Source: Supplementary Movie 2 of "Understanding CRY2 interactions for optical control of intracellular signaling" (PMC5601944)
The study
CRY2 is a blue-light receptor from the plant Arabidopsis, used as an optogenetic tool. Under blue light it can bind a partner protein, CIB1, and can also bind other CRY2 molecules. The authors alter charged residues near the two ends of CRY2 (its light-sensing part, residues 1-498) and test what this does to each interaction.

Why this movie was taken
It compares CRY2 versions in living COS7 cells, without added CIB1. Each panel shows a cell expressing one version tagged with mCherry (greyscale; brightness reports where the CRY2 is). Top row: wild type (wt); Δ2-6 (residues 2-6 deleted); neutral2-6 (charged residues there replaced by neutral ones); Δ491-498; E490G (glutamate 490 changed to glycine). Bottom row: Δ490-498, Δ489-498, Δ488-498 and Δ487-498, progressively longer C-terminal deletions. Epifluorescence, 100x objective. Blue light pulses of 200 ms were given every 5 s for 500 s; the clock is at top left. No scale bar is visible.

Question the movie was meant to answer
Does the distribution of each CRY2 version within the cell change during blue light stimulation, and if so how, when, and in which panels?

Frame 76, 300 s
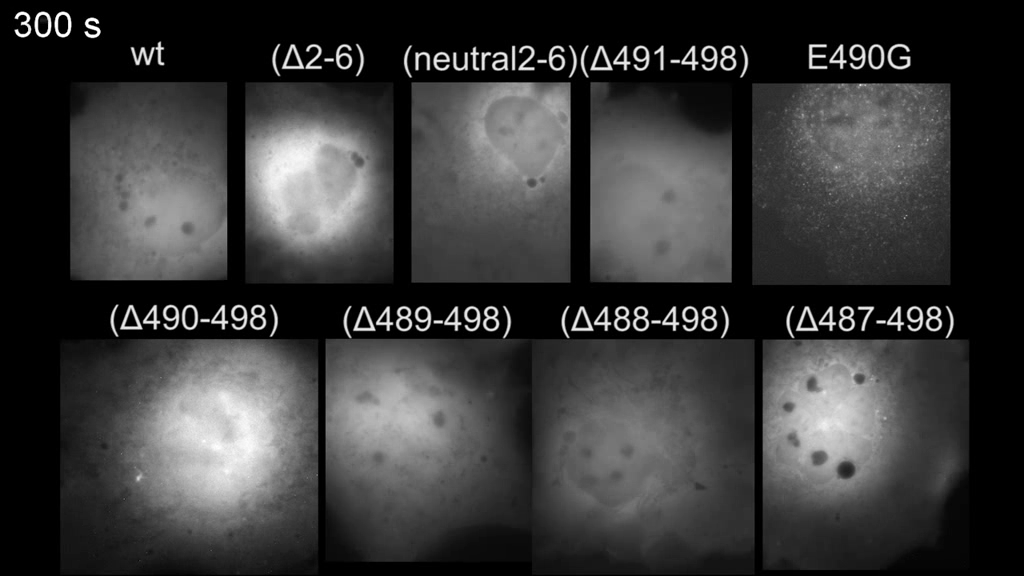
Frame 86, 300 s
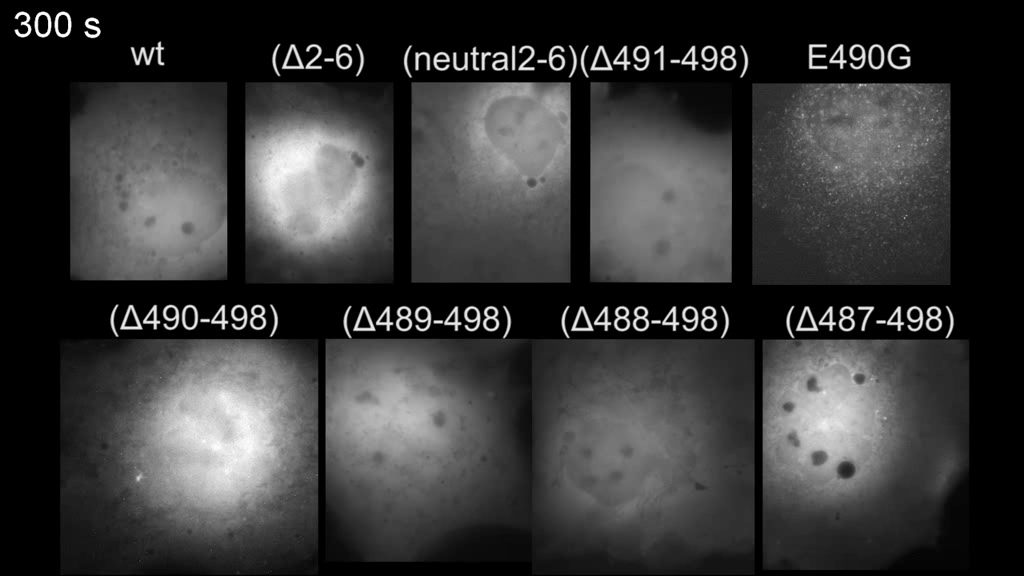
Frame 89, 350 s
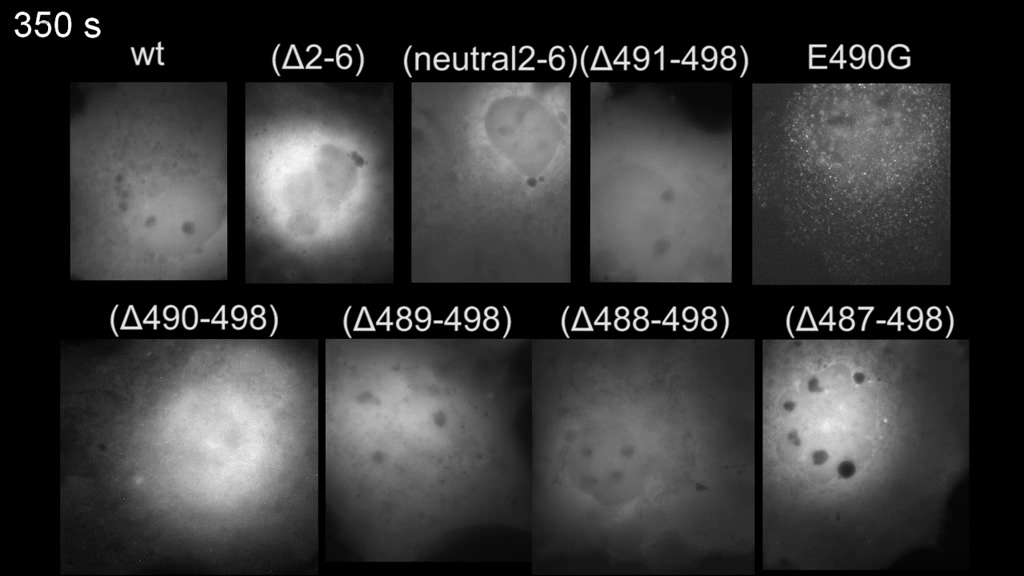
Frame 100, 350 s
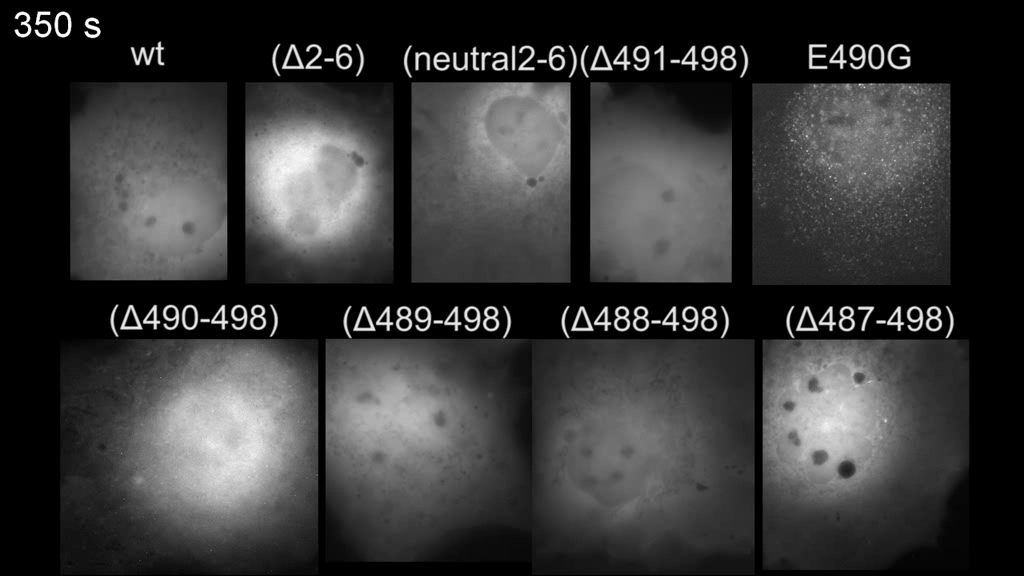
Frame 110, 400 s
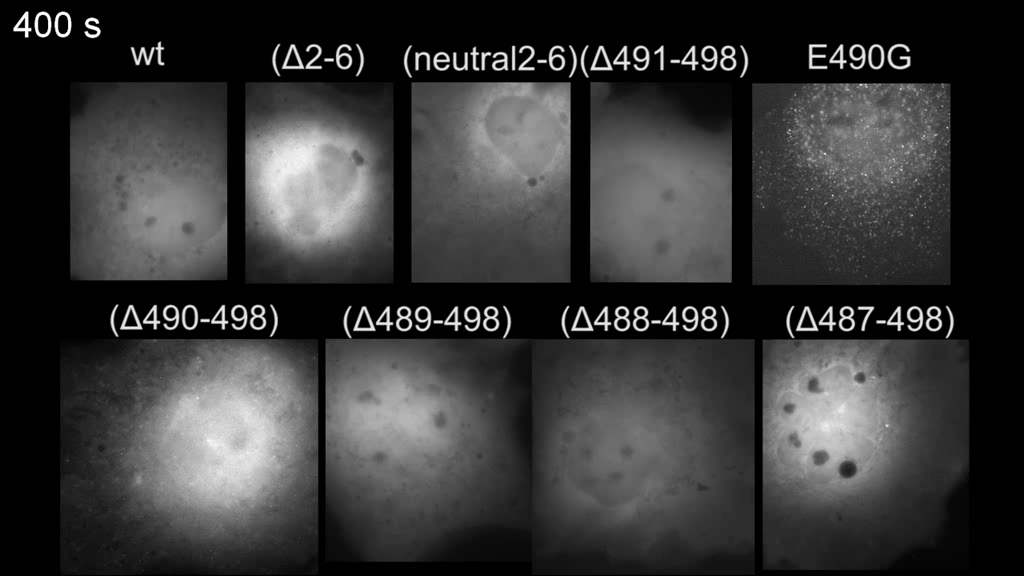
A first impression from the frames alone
Visible clustering is not monotonic with C-terminal truncation: only the deletion ending at arginine 489 forms puncta. Frames: Δ490-498 gains many small puncta between 300 and 500 s, while the tails one residue longer and one residue shorter stay dispersed, as do the two shorter ones. Inference: removing glutamate 490 permits self-association, and the residue left at the new end, probably arginine 489 together with the terminal carboxylate, matters as well. The sequence behaves more like a charge patch than a steadily unmasked surface. A simple 'the tail blocks oligomerization' model would predict clustering in every deletion that loses residue 490. Only one cell per version is shown, with unknown expression.

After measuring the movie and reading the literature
Only one tail deletion makes CRY2 clump
Of five light-sensor proteins with progressively shorter tails, one cell each, only the one cut just after arginine 489 formed clumps in blue light; the source paper already reports this and explains it by electric charge.

What was not tested comes first. The movie shows one cell per protein version, no truncation carries a neutral residue or lysine at 489, and nothing here measures oligomers too small to see. The claim is limited to visible cytosolic clusters of mCherry fusions.

Within that limit the observation holds: 1 of 5 tail deletions clusters. The Δ490-498 cell goes from 9 to 129 spots in 500 s. Δ491-498, Δ489-498 and Δ488-498 never exceed 6; Δ487-498 stays between 18 and 33 without a progressive rise, and about half its final spots were there before light. E490G, the known strong clusterer, reaches 305. My first sensitivity test was too lenient; repeated at the counting threshold, spots like those counted in Δ490-498 would be found at 85-90% in the dispersed panels, but fainter ones mostly missed. Two results weaken the timing: focus changes in the Δ490-498 panel at 350 s, and modest blur erases most of its spots. 'From 300 s' is therefore unreliable; the end point is not in doubt.

The explanation is the authors' own: glutamate 490 opposes self-association and arginine 489 favours it. Movie 3 agrees: arginine or histidine at 490 gives many clumps, an acid at 489 gives no increase. The test the reader proposed is already in the paper: CRY2(1-488)E is Δ490-498 with arginine 489 replaced by glutamate, and it stays dispersed (Supplementary Fig. 5). A charge threshold, chosen after the fact, fits 13 of 14 versions; the exception, R489E,E490R, has wild-type net charge and clumps strongly. Position matters as well, as the paper says. The authors also note that Δ488 and Δ487 form some clusters on the ER, so arginine 489 is not essential everywhere.

The source states the finding in its text, Fig. 1d,e and the movie caption, maps the charge and debates it in review. It is a correct rereading of a published result.

One part of the reader's inference fails. The primers have no stop codon; each cut runs on into Ala-Arg-Asp-Pro-Pro before C-terminal mCherry, so there should be no free carboxylate at residue 489. This linker is net neutral and neither supports nor contradicts the charge totals; I withdraw my earlier suggestion that it did. Whether its residue order matters is open and unlikely to be the main cause.

A reporting slip: Fig. 2c-e labels as Δ489-498 the bars whose values the text gives for Δ490-498. The movie agrees with the text.

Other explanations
1) Expression or choice of cell, about 10%. For: one cell per version; clustering depends on concentration (Fig. 3d); display grey levels cannot be matched. Against: the paper quantifies Δ490-498 over several cells and the authors state similar expression between mutants.
2) Focus, about 5% as the whole cause, but likely to affect the apparent onset. For: change at 350 s; blur removes spots. Against: counts keep rising at 400, 450 and 500 s; Fig. 1e agrees.
3) Steadily unmasked surface, about 3%. Against: Δ489, Δ488 and Δ487 stay dispersed with 85-90% sensitivity to Δ490-like spots. It survives only if later cuts damage the protein; Supplementary Fig. 3 shows all five truncations recruited to the ER by CIB1, arguing against gross damage.
4) Linker order or mCherry distance contributing alongside residue 489, about 10%, overlapping with the best explanation. Not excluded. Against it as the main cause: (1-488)E has the same length and linker as Δ490-498 and does not cluster.
5) Terminal carboxylate, about 2%: contradicted by the primers.

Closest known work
Nearest: PMC5601944 (opened, the source): same cells, same observation, same charge explanation. Left as new: only the note that the primers exclude a free carboxylate.
PMC5482817 (opened): a 9-residue C-terminal extension (CRY2clust) enhances clustering of CRY2(1-498). Same: what is attached at the C-terminus matters; the tail in its primer ends DPPDLDN, sharing Asp-Pro-Pro with the linker here (translated by hand). Differs: hydrophobicity at position 7 is decisive; no truncation before 498 in the passages read.
PMC12212125 (passages): scan of residues 321-412 for CIB1 binding. PMC7782693 (passages): CRY2-PHR tetramer; no passage on 489 or 490 returned. PMC12661439 (abstract only): CRY2 oligomer sizes in cells.

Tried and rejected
First spot count: boxes included panel borders, redone with eroded masks. First spike-in used a looser threshold than the counts, replaced by a check. Δ487-498 as a slow clusterer: no progressive rise, about half pre-existing. Δ491-498 jump at 500 s: display scaling. Terminal carboxylate: rejected from primers. Linker as support for net charge: withdrawn, it adds zero. Net charge alone: fails on R489E,E490R.

